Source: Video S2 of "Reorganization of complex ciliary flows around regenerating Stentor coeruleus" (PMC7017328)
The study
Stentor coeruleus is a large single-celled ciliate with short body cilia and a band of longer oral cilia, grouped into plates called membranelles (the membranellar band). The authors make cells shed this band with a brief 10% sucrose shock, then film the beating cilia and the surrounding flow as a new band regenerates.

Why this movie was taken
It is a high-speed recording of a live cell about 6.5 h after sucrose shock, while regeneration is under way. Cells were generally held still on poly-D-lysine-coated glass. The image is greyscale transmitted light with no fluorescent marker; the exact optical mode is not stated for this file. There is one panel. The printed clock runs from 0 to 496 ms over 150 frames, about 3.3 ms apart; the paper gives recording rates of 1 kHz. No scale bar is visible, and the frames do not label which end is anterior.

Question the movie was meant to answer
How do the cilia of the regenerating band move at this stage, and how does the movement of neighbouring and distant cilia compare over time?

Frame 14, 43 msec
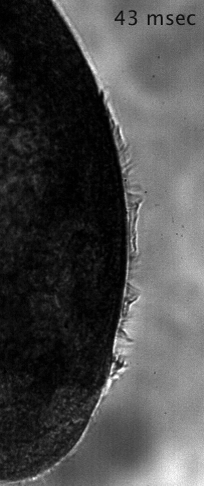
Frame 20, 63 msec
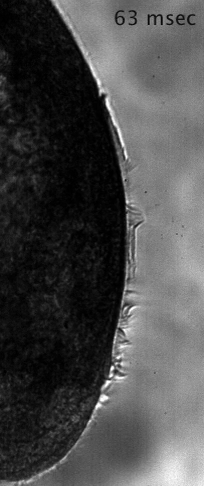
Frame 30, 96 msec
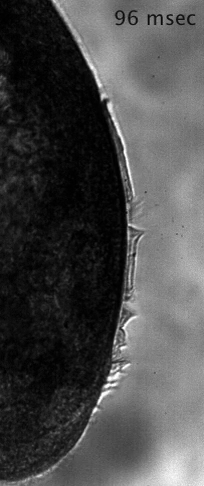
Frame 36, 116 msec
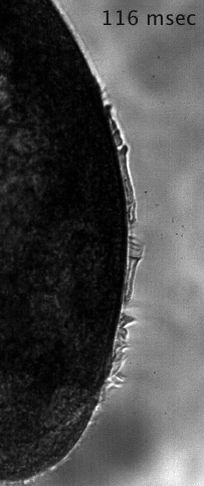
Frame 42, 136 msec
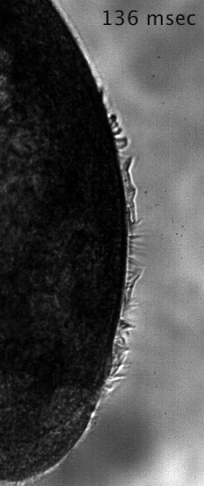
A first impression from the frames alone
The direction in which folding spreads reverses within three beats. Seen: in the first cycle the fold starts at the notch and grows forward over about 40 ms. In the second it appears almost together over many plates (about 183-196 ms). In the third it forms ahead (about 330 ms) and then reaches back to the notch by about 366-373 ms. Inference: local metachronal direction here follows whichever neighbour is momentarily ahead, not a fixed polarity or a pacemaker at the band's end. Reversal within half a second, while the mid-band wave keeps its direction, would be an unusually direct view of metachrony emerging from detuned oscillators.

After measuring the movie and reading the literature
Slow end of regrowing cilia band drifts behind
In one regenerating Stentor, cilia at one end of the new band beat about six times a second while the rest beat about eight, so the folding at their border spreads one way, then almost all at once, then the opposite way, over three beats.

Stentor rebuilds its band of oral cilia over about eight hours. The finished band carries one orderly travelling wave; at 6.5 h it does not. The first reader noticed that near one end of the new band folding spreads forward in one beat, appears almost everywhere in the next, and spreads backward in the third. In this one cell, over these three beats, that is real. Onset slopes are +0.78, +0.16 and -0.71 ms per pixel; the first and third exclude zero. The frames show it directly. The cell hardly moves, and the mid-band keeps its delay and direction in four of four beats.

The tests that would settle the cause cannot be run here: a longer recording, a second cell at this stage, or a change of coupling. Within the movie, the end zone beats about 6.1 times a second and the rest about 7.9. The lag shifts by 11.8 and then 13.6 frames per beat, against 9-12 expected from the periods. A second method agrees: phase drifts across the border by 0.45-0.71 cycle, while neighbouring pairs further along change by 0.01-0.11. So the reversal needs no switch in polarity; a frequency difference produces it.

Three things count against a neat story. The drift is less than one cycle, so a full slip and return was not seen and a temporary phase excursion remains possible. The end zone seems to slow during the movie. And the border has width, with intermediate frequencies between the two stretches. The reader's claim that direction follows whichever neighbour is ahead is a description, not a tested mechanism.

At 8.5 h the straight part of the band has one frequency and one direction in nine of nine windows. That is a different view and perhaps another cell, and its far end could not be judged. The flow movie was not usable.

The paper reports intermittent, incomplete waves without long-range coordination, and cites primordium-facing membranelles as suggested pacemakers. It describes no frequency border or reversal, and its marked region seems to leave this zone out. Matched by eye, the slow zone is probably the primordium-facing end. If so, that end was slower than the band and did not drive it one-to-one in these beats.

The physics is known: Volvox shows two locked groups with different frequencies and recurrent slips between them, and detuned model chains show slips and wobbles. What is added is one beat-resolved case inside a single regenerating cell.

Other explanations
1. Temporary phase excursion (a wobble) without a slip: about 0.25. Drift reaches only 0.45-0.71 cycle, and detuned model chains show such wobbles. The movie ends too early to decide.

2. A slowing end zone rather than a stable slow frequency: about 0.35 as a contributor. Its second period is 10% longer than its first and its frequency falls in most signals. Its first period (47.5 frames) is already longer than the far 36-39, so slowing within the movie is not enough.

3. Switch of polarity or coupling at unchanged frequency: about 0.05. Frequencies differ, and the lag moves in similar steps rather than flipping.

4. Rotation, drift or focus change: under 0.05. Sub-pixel drift; the mid-band lag is constant.

5. Slow zone not membranellar band, or partly out of plane: about 0.1. It forms the same folded ridge, continuous with the band, though dark loops there show out-of-plane bending.

6. A pacemaker at this end driving the band: disfavoured over these three beats, because the zone is slower and not 1:1 with the band. It depends on the inferred orientation, and driving at other times is not excluded.

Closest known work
Nearest: PMC4528573 (passages opened; Volvox). Same: two phase-locked groups at different frequencies, a transition zone mixing both, recurrent slips tied to steep local frequency bias. Differs: separate cells without intercellular connections, many colonies, average wave always in one direction; no beat-by-beat reversal in the passages read.

PMC6097603 (passages opened; driven colloid chains). Same: detuning, slips, wobbles, locked and unlocked groups together. Differs: not living.

PMC9940908 (passages opened; zebrafish nose). Same: frequency patches with local synchrony only. Differs: many cells.

PMC7017328 (source, opened): same movie; intermittent waves only.

PMC3973360 and PMC4113993: search listings only, not opened.

Left as new: a beat-resolved reversal at a frequency border inside one cell's continuous regenerating band, seen once.

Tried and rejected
- Drift, repeated frames and focus change as causes: rejected.
- Two-harmonic fits sometimes chose 3 Hz, a subharmonic, for the near zone. I relied on autocorrelation, event times, fixed-frequency and half-movie fits.
- The first half-maximum texture onsets in the border zone had extra crossings; not used for slopes.
- Cycle 4 slope over the whole zone: not usable, because the near end had not refolded.
- Flow movie: fits sat near the 2 Hz lower limit; not testable.
- Lower-left end of the 8.5 h movie gave 24-25 Hz, but nearby non-band cilia beat at 23.4 Hz, so it neither supports nor excludes a border at that end.
- Texture at arc 165-175 gave 6.95-7.5 Hz, so the border has width and is not a sharp step.
- Aligning the Fig 3 kymograph with the movie: could not be done.
- Searches found no such report in Stentor; older cut-band work lies outside the corpus, so absence from print is not established.

